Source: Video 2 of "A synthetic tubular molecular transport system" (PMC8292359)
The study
The authors build hollow tubes from DNA origami, with no cells involved. Rod-like DNA "pistons" are loaded into tube subunits ("barrels", about 64 nm long), which are joined into filaments and capped at both ends. The authors use single-molecule fluorescence microscopy to examine how pistons behave inside the tubes.

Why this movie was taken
It is an example from samples treated with invader DNA strands, which are added to detach pistons from their docking sites inside the tube. The ratio of loaded to empty barrels sets how many pistons a filament carries, so one filament may hold several. Filaments are fixed to a coated glass surface by biotin-neutravidin. Red: Cyanine-5 on the barrels (filaments). Green: Cyanine-3 on the pistons. The two channels are merged in one panel; overlap looks yellow. TIRF microscopy, stated to play in real time; the methods give 10 frames per second per channel. Each camera pixel is 104 nm. No clock or scale bar is seen in the supplied frames. No electric field is mentioned for this movie.

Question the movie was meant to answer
How do pistons behave along a filament after release treatment, and how do pistons sharing one filament behave relative to each other?

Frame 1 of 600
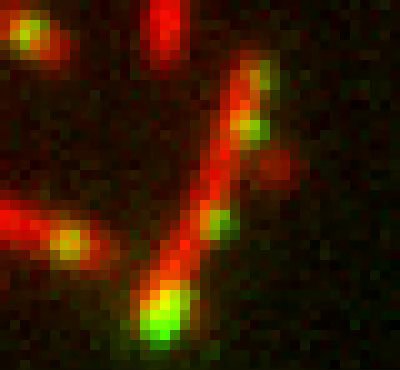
The system is a cell-free transport track made of DNA origami. Barrels about 64 nm long polymerise into a hollow filament, and rod-like pistons sit in its bore. Each piston starts out hybridised to a docking site; an invader strand displaces that base pairing, after which only the tube wall, the end caps and other pistons should constrain it. With no motor, fuel or applied field, a freed piston should move by thermal diffusion in one dimension, and pistons too wide to pass one another should keep their order. The movie tests both expectations.

Here the Cy5 barrels form one nearly straight central filament roughly 3 µm long, so probably 40–50 barrels, held along the glass by biotin-neutravidin. It carries at least four separate Cy3 piston signals: a faint one near one end, a second a little further in, a third past the middle, and a much brighter one at the opposite end. That bright spot probably holds several pistons closer together than light can resolve, perhaps gathered against the cap, though dye number could also contribute. The spots' slight sideways offset is probably channel misalignment, not pistons outside the tube. Two neighbouring filaments each show one piston signal. A single frame cannot tell released pistons from docked or stuck ones.

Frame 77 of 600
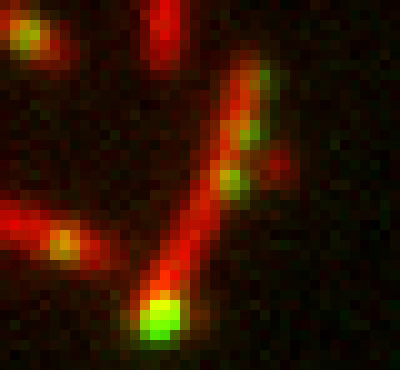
The invader has evidently freed at least two pistons on the central filament: they wander in both directions along a track that stays fixed. The piston past the middle rests for just over 1 s, then hops and travels about 1.3 µm toward the upper cap, joining the two already there, so three signals fuse into one bright patch. The patch later stretches out, and three separate spots are present again, the innermost now just above the middle. This coming and going, without steady drift, fits thermal diffusion in the bore and shows the pistons met without sticking lastingly. Three spots in and three out fits single-file movement, but their order is unproven because they could not be resolved while clustered.

The faint piston at the upper end is different: whenever it is resolved it lies at the same place within about 0.02 µm, so it may be still docked or stuck.

The bright group at the lower end only shifts and briefly stretches, probably several pistons crowded against that cap, though some could still be docked. On the left-hand filament, the piston moved roughly half a micrometre inward and back, so it is free too; the upper-left one barely moved and may be docked, stuck or on a short track.

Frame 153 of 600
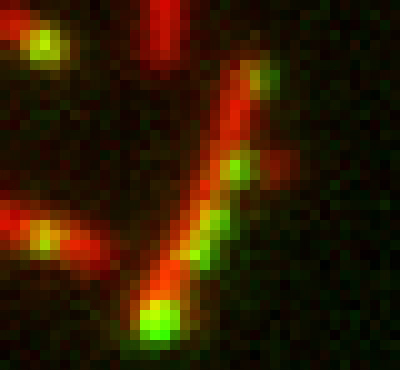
The pistons keep diffusing back and forth, and the lower group now loosens too. The three upper signals first packed into one compact patch near the upper cap, then two of them moved inward, spread apart and met again near mid-bore. The faint piston alone stayed beside the cap, at the same place, although the bore next to it was empty for several seconds; it is probably docked or stuck there. The lower group next stretched inward and shed signal up the bore. Now one piston sits just above the middle, and a double-lobed streak lies below it, clear of the still bright lower group.

The simplest single-file reading is that two upper pistons moved down while one left the lower cluster, whose share of the filament's Cy3 signal falls from about 57% to 40%. That makes five or more pistons in total, and the lower ones are not all docked. Passing remains untested because most spots look alike and merge.

On the left-hand filament, the piston moved about 0.5 µm away from the visible end, lingered, and came partly back. The upper-left piston moved about 0.4 µm to its filament's end and returned halfway, so my earlier suggestion that it was docked or stuck now looks unlikely.

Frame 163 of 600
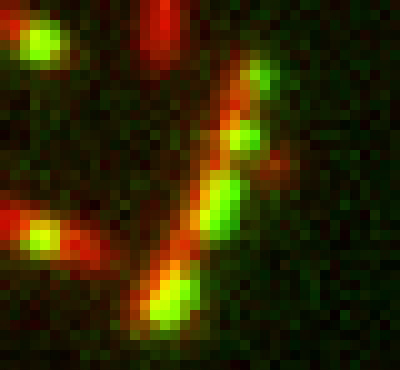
The pistons on the central filament spread inward over about a second, probably because thermal motion redistributes them within the space their neighbours leave. The lower streak first contracted and moved up about 0.4 µm, then merged briefly with the piston just above it. They separated again, and that upper neighbour ended about 0.3 µm closer to the cap. Neighbours that cannot pass would behave this way, but the merger hid their order, so passing is not excluded.

The streak stays bright and elongated in most positions, so two or more close pistons now seem likelier than one piston blurred during an exposure. The lower group also leaves its cap, shifting and stretching inward by about 0.2 µm, which strengthens the case that it is mostly undocked.

The upward shift need not mean a drive: the piston on the left-hand filament jumped back and forth by up to 0.4 µm and ended where it began, and the upper-left one made a brief excursion to its filament's end and returned.

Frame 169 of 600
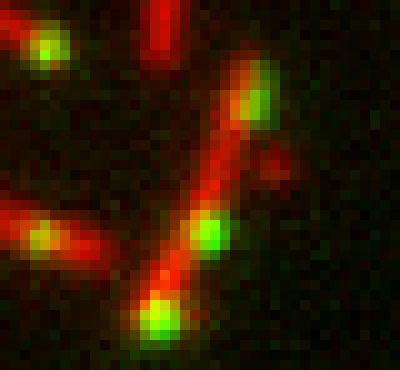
The crowded pistons on the central filament briefly space out far enough to count, then close up again within about 0.6 s. The bright streak splits into two distinct pistons about 0.7 µm apart, so it held at least two pistons and motion blur alone cannot explain it. At that moment five separate signals lie along the bore. The lower group had just shown an inner lobe before packing back against its cap, so it probably holds more than one piston, making six or more in all likely.

The middle pair then draws together, moves down and ends as one compact bright signal. In the last step the upper neighbour probably jumps about half a micrometre toward the two-piston patch near its cap. Gaps that open and close in this way fit free diffusion without lasting adhesion. The sequence can be read as single file throughout, but the identical pistons' repeated merging still leaves passing untested.

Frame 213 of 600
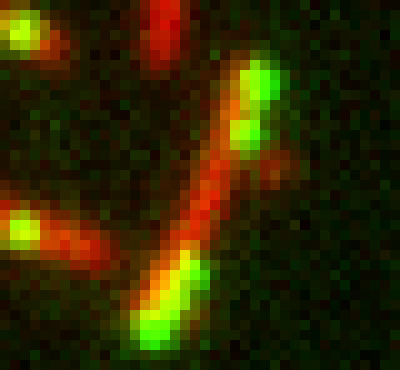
The middle pair of pistons lets go of its close contact and its members end up in opposite groups, as expected if the pistons cluster by chance and do not bind. For about two seconds they travel as one bright signal, while the lower group opens into two lobes about 0.5 µm apart, supporting the count of at least six pistons.

The middle signal then dims as the lower group grows longer and brighter, probably because one partner has moved down toward that group. That piston next appears alone just above the group, then merges into a streak about 0.8 µm long against the lower cap. The other partner moves up by almost 1 µm in about 1.5 s, stopping short of the upper patch and leaving the middle bore empty. This fits single file without any reordering, though the downward merger again hides identity.

On the upper-left filament, the piston withdraws about 0.3 µm from the end, confirming that it is mobile.

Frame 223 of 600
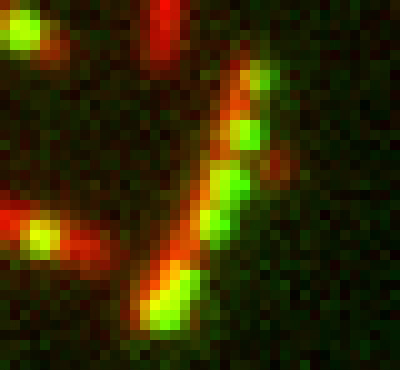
The upper group comes apart in about a second, as free pistons spread into the empty middle bore. One piston remains by the upper cap, while its partner and the next piston down each move inward by about half a micrometre, merging briefly on the way. Meanwhile, the innermost lower piston leaves its group and climbs roughly 0.5 µm, ending almost touching the lower of those two. Five signals line up, and the lower group repacks, then stretches inward, so the count of at least six still holds. Opposite movements at the same time argue against flow or drift and fit diffusion with short-range exclusion.

The piston left at the cap carries about 10% of the filament's Cy3 signal, against roughly 16–17% for each neighbour, and lies exactly where a faint piston lay in the first frame. Patches formed when a neighbour joins it carry about the sum of the two, so it is probably one piston with fewer dyes and not an ordinary one in dimmer light. Because it has not moved detectably, it is probably still docked or stuck near the cap; its staying outermost is then no test of single file.

On the left-hand filament, the piston jumps about 0.25 µm toward the visible end.

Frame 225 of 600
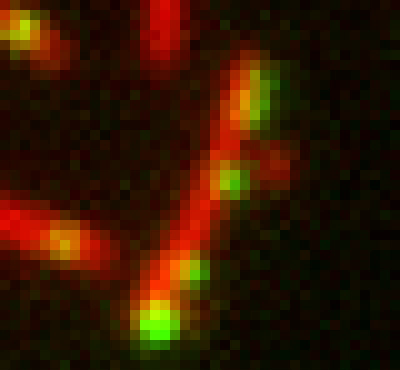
The crowded middle opens again within about 0.2 s, as free pistons diffuse in opposite directions toward the two ends. The two pistons nearly touching just below mid-bore part: the upper one stays put, while the lower one probably moves about 0.5 µm toward the lower group, mostly in the last step. It could instead have joined that group while another piston emerged, since identical pistons cannot be traced across such a jump.

The lower group first contracts, then packs about 0.3 µm closer to its cap as one compact signal that far outshines the single pistons, so it still probably holds at least two. The second piston from the top moves up roughly 0.3 µm and blends with the cap piston into one elongated patch. Six or more pistons and single-file order therefore still fit.

Piston signals dim on all filaments together, which suggests a change in illumination or display scaling, not piston loss. The left-hand piston moves about 0.25 µm farther toward the visible end.

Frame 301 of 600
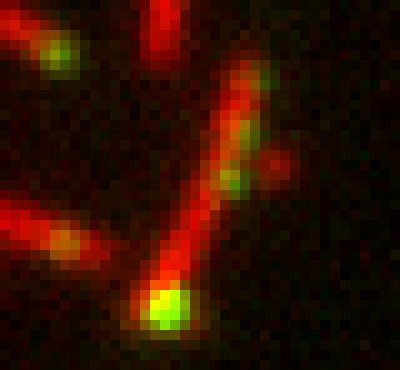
The pistons keep diffusing, but the upper group now moves more freely than the lower one. The third piston first pauses near mid-bore for almost 3 s, within about 0.1 µm, while its upper neighbour comes down to meet it and then packs against the cap piston. The third piston then leaves, and for the next 5 s it moves back and forth over roughly half a micrometre, repeatedly merging with the second piston and returning to about where it had paused. Any hold there, perhaps by rebinding, is therefore weak and brief, and the encounters leave no lasting attachment.

The dim piston at the upper cap does not join in: it reappears at the same place after every merger, as expected if it is docked or stuck.

The piston above the lower group joins it, and they stay compact for roughly the last 6 s. The patch carries almost 60% of the filament's Cy3 signal, so it probably holds at least three pistons, through chance crowding or weak adhesion.

The upper-left piston reaches its filament's end, while the left-hand one moves away and returns. All piston signals and the background brighten and dim together, so these changes come from display scaling and not from dye loss.

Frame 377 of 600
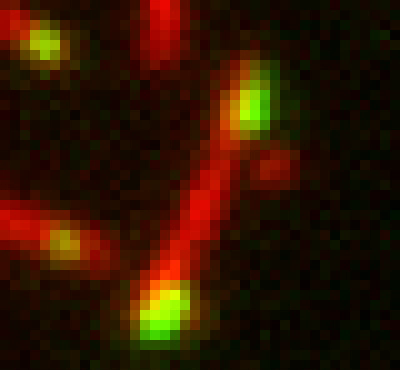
The three upper pistons gather at their cap, leaving the middle of the bore empty: two groups now occupy opposite ends. The third piston leaves mid-bore at once, rising roughly 0.7 µm within about 0.3 s to join the others.

The inner two then travel mostly close together as one bright signal, loosening inward and closing up again. Once, the third piston darts back almost 0.9 µm to mid-bore and returns within about 0.3 s. Soon afterwards all three pack tightly against the cap for nearly 2 s, then spread again. Reversals like these fit diffusion with exclusion, without permanent attachment.

The dim piston reappears outermost, at its usual place, whenever the pair backs away. The tightly packed patch carries about 41% of the filament's Cy3 signal, matching one dim and two ordinary pistons, so uneven illumination is an unlikely cause of the dimness. The lower group also stretches, briefly shows two lobes and repacks, which argues against rigid adhesion.

The left-hand piston moves about 0.45 µm away and returns, and the upper-left one withdraws about 0.2 µm from its end, so the neighbours show no shared drift.

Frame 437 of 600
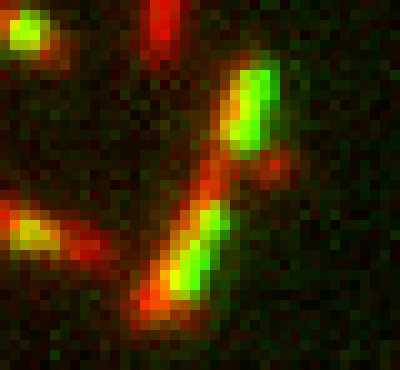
The lower group of pistons finally leaves its cap. In the last 0.4 s or so it moves about 0.4 µm inward as a streak nearly 1 µm long, and the bottom of the bore now shows barrels with only weak piston signal. None of the bright pistons there is therefore permanently docked or glued to the cap; the weak remnant could be a poorly labelled piston that stays put. Room opened first: the group stretched inward, and its innermost piston climbed to about 1.1 µm from the rest before the others spread too.

Meanwhile the upper inner pair packs against the cap piston, spreads inward, gathers into one bright signal and moves to about 0.9 µm from the cap, then returns as an elongated patch. The dim piston stays at its usual place while they are away, so it still looks immobile. Six or more pistons still fit. Both groups reverse or disperse without lasting attachment, consistent with diffusion, while the left-hand and upper-left pistons move about 0.35 and 0.2 µm from their filament ends.

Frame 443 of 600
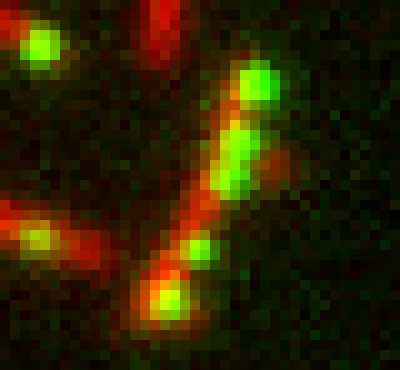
The lower pistons come apart within about half a second, and the lower group turns out to be at least three separate pistons sharing the bore. The group first slips back toward its cap while its innermost member stays inward. A second piston then joins that member, and all three stand about 0.5 µm apart. With three upper pistons, that makes six, the firmest count so far. The outermost is the brightest, with about 24% of the filament's Cy3 signal against 15–17% for each of the other two; it may carry more dyes, or be two pistons that never separate.

In the last step the outer two barely move, while the innermost rises about 0.4 µm. At the same time, signal leaves the upper patch and meets it in an elongated streak near mid-bore. Upper and lower pistons probably now touch there, as single-file diffusion allows, though the merger hides their order.

The signal left at the upper cap now carries about 25% of the total, the sum of the dim piston and one ordinary piston, so two pistons are probably there and the streak holds the third. The left-hand piston jitters by up to 0.25 µm, while the upper-left one moves about 0.2 µm back toward its end.

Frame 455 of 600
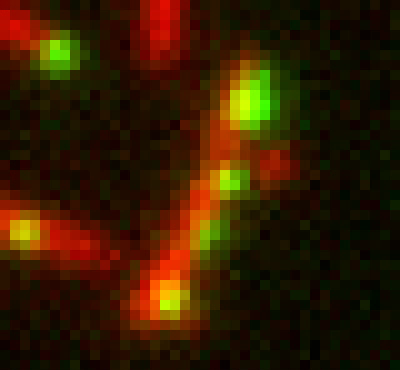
The pistons on the central filament keep sharing the bore as separate diffusers: for about 1.2 s the former lower group stays spread out and does not repack. The contact between upper and lower pistons ends within about 0.2 s, with the upper signal pulling back toward its cap and leaving a single piston near mid-bore, probably the innermost lower one. The upper pistons then stretch down to meet it twice more and withdraw each time, repeated collisions without lasting adhesion.

That mid-bore piston hardly shifts, perhaps because neighbours hem it in or because it is briefly rebound. The piston below it jumps up about 0.5 µm in 0.2 s, stops just short of it and retreats, as expected if it cannot pass. The outermost stays near the lower cap and keeps about 23% of the filament's Cy3 signal, half again as much as each of the two above it, so crowding explains most of that group's earlier brightness.

Three lower signals plus a bright upper patch with about 43%, as expected for one dim and two ordinary pistons, still fit six in single file, but mergers keep the order unproven.

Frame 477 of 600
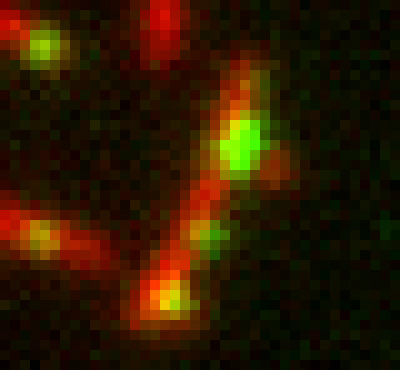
The innermost lower piston stops lingering at mid-bore and joins the upper pistons, so any hold there was temporary. The upper patch first stretches and splits into two lobes while that piston stays put. About 0.4 s later, one bright signal sits at its position, probably because upper pistons have moved down against it. The bright group then shifts toward the upper cap, disperses into a long streak and gathers about 0.5 µm above mid-bore, so crowding remains reversible.

The next lower piston drops toward its neighbour at the lower cap, climbs about 0.5 µm to meet the streak and partly retreats. The bright group now carries about half of the filament's Cy3 signal, so it probably holds three ordinary pistons, with two more below it. With a dim signal repeatedly exposed at the upper cap, at the same place as before, six still fits. That dim piston stays behind while all its neighbours leave, so it is probably held there.

The left-hand piston moves about 0.5 µm toward its filament's end and back, while the upper-left one withdraws 0.2 µm, again showing no common drift.

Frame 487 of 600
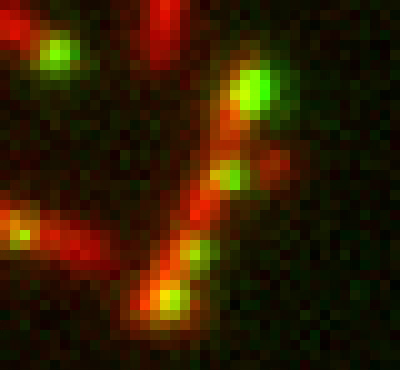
The upper group breaks up again and gives back one piston, as expected of unbound pistons jostling in the bore. Over about 1 s, the group first stretches toward the upper cap and packs near it, reabsorbing the dim outermost signal. It then elongates inward and splits. One piston separates and moves down to near mid-bore, while the rest close up against the cap, leaving about 0.9 µm between them.

The released piston is probably the innermost lower one: the last to join would be the first to leave in single file, though the merger hides its identity. It stops close to where that piston lingered before, which could reflect chance or a weakly rebinding site.

The piston below climbs about 0.25 µm, then drops roughly 0.45 µm and stays there, apart from its almost unmoving neighbour at the lower cap. Three separate pistons plus a bright upper patch still fit six. The left-hand piston moves about 0.25 µm toward the visible end, then about 0.5 µm away, while the upper-left one goes to its filament's end, withdraws and returns.

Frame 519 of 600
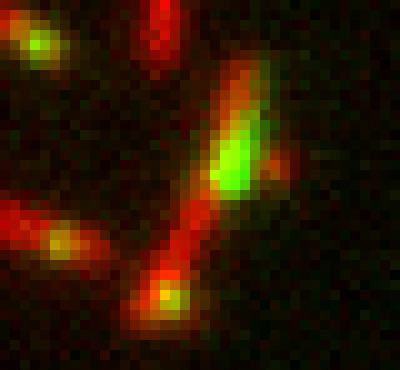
The freed pistons redistribute from both ends into one large group, leaving a single piston near the lower cap. The mid-bore piston climbs back into the upper patch within about 1.5 s, so any rebinding there was again temporary. The next piston then follows, and the patch lengthens into a bright streak over 1 µm long. They join nearest first, as single file predicts. Given the earlier count of six, this group probably holds five, although it cannot be resolved.

In the last 0.5 s or so, the bright streak draws together just above mid-bore, leaving the upper bore with only faint signal. Most upper pistons are therefore not held at that cap; the faint signal may be the retained dim piston.

The lowest piston moves about 0.3 µm outward and returns. The left-hand piston jumps back and forth by up to 0.4 µm, and the upper-left one withdraws about 0.25 µm. This gathering therefore needs no common flow and fits chance diffusion, though weak attraction is not excluded.

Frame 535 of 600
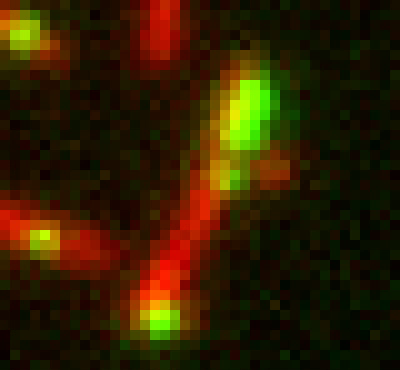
The large upper group breaks up after about half a second, which argues against lasting attachment. It first stretches almost to the upper cap, then contracts just above mid-bore with dim signal exposed beyond it. Within the next 0.3 s, most of the group shifts about 0.4 µm toward the cap, while one piston is left near mid-bore, about 0.7 µm from the patch. The patch carries about 57% of the filament's Cy3 signal, so it probably holds the dim piston and three ordinary ones, keeping the total at six.

The separated piston stays nearly still for about 0.8 s. Repeated pauses in this region would fit weak rebinding, but chance or crowding could also explain them.

This piston looks faint only beside the crowded patch: its share is about 17%, as for other ordinary pistons. The lone lower piston moves about 0.35 µm outward and keeps its own share of about 25%; its apparent brightening follows the display scale. Brightness therefore still separates the two outermost pistons from the rest, but the ordinary pistons between them cannot be told apart, and their order through mergers remains unproven.

The upper-left and left-hand pistons each end about 0.2 µm farther from their filament ends.

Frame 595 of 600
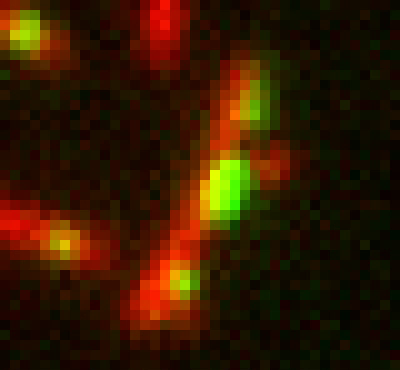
The pistons keep trading places between groups, and by the end the mobile ones have left both caps more open and crowded toward the middle. The upper group first stretches into a streak about 1.3 µm long that takes in the mid-bore piston. It then draws together and releases one piston below, the order single file predicts if nearest in is first out.

That piston first hovers for about 2 s well below mid-bore, over half a micrometre from the earlier pausing place, then wanders up and down. This weakens my suggestion of one particular rebinding site, though other docking sites could act.

In the last half second, the bright group shifts about 0.75 µm inward and probably takes that piston up again, leaving one ordinary piston behind with the dim signal near the upper cap. Meanwhile the lowest piston moves about 0.5 µm the opposite way, so flow is not needed. The middle group carries about half of the filament's Cy3 signal, so it probably holds three pistons; with two above and the bright lowest one, six still fits, though weak attraction and hidden passing remain possible. The left-hand piston wanders about 0.45 µm away and returns.

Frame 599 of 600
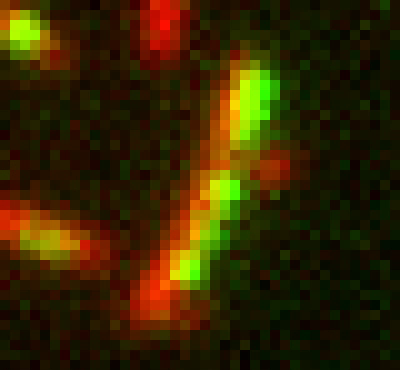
The middle group breaks up within about 0.4 s as its pistons spread along the bore, further evidence against lasting adhesion. The mobile upper piston first moves about 0.4 µm inward until it almost touches the group. The signals then stretch into a nearly continuous streak, and finally a bright upper patch re-forms near the cap, about 1 µm from a separate mid-bore piston. Weak signal joins that piston to the lowest one, probably another piston. The upper patch carries about 46% of the filament's Cy3 signal, as expected for one dim and two ordinary pistons, so six still fits.

The lowest piston shifts only slightly, while the left-hand one jumps about 0.45 µm away and partly returns, so no common drive is needed.

Over the whole movie, most pistons are mobile yet retained in the tube, colliding and separating reversibly, while the dim one at the upper cap shows no detectable movement. This fits one-dimensional diffusion with exclusion beside one docked or stuck piston. The brightest piston is always the lowest when it can be resolved, as single file predicts; among the four ordinary pistons, mergers leave the order unproven.

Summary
DNA-origami barrels form a hollow, capped track about 3 µm long, fixed to the glass. Invader strands compete for the base pairing that docks the pistons; freed pistons then need only thermal motion. At about 10 frames per second, the movie lasts roughly 60 s. Cy3 shares give six signals: a dim one at the upper cap (about 10%), four ordinary ones (about 17% each) and a brighter lowest one (about 25%). Pistons are already mobile by frame 77 (about 8 s): two wander and repeatedly crowd against the dim one, which never moves detectably. Around frame 169 (17 s) the middle streak splits in two, and by frame 213 (21 s) its members have probably joined opposite groups. By frame 377 (38 s) pistons crowd near both ends, leaving mid-bore empty. The lower group moves inward by frame 437 (44 s) and resolves into three pistons by frame 443. By frame 519 (52 s) about four ordinary pistons gather above the lone lowest one, and the group breaks up by frame 535. At the end (60 s) pistons are spread along the bore again. Pistons on neighbouring filaments wander independently.

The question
The movie answers partly. Most pistons move back and forth along the filament while staying inside it, without steady drift (frames 77, 377, 437 and 599), but the dim one at the upper cap behaves as docked or stuck. Opposite movements at the same time (frames 213–225) and independent motion on neighbouring filaments argue against flow, and fit one-dimensional diffusion. Pistons sharing a filament meet, crowd and separate without lasting attachment (frames 169–213, 443–487, 519–535). Nearest neighbours usually join and leave first, and the brightest piston is always the lowest when resolved, so single-file movement is likeliest. However, the four ordinary pistons look alike and merge below optical resolution, so passing among them is not excluded. There is no untreated control here, so release by invader is inferred. The display is rescaled from frame to frame, so brightness is comparable only as a share of the filament's signal.

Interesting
1. The dim piston stays within about 0.02 µm of one place near the upper cap for the whole movie, even with about 1 µm of bore empty beside it. Incomplete invader release, binding to the cap or a damaged barrel could hold it. Confidence is high that it is immobile, low for the cause. Count immobile pistons against invader concentration, and with docking strands absent. The lower group also stays mostly near its cap for about 44 s before dispersing; chance crowding or weak attraction could explain that, to be tested against simulations of hard rods.

2. Single pistons pause for about 1–4 s or more, then leave. Resolved pistons are found most often near mid-bore and about two thirds of the way down, and different pistons seem to use the same places at different times (frames 225–252, 443–463, 482–499, 535). Transient rebinding at several docking sites or rough barrel junctions would fit; hemming by neighbours could also help. Confidence is moderate that preferred places exist, low for the cause. Track one piston per filament, and compare docking strands present, blocked or absent.

3. Some pistons jump about 0.5 µm in 0.2 s, implying roughly 0.6 µm²/s, but these are selected fast steps. Mean squared displacement over 0.1 s gives only about 0.1 µm²/s for the left-hand piston and 0.05 µm²/s for the lowest central one, pauses included. Confidence is moderate for this range, since pauses, confinement and exposure blur all lower it. Single-piston filaments, faster imaging and differently coloured pistons would also test order.

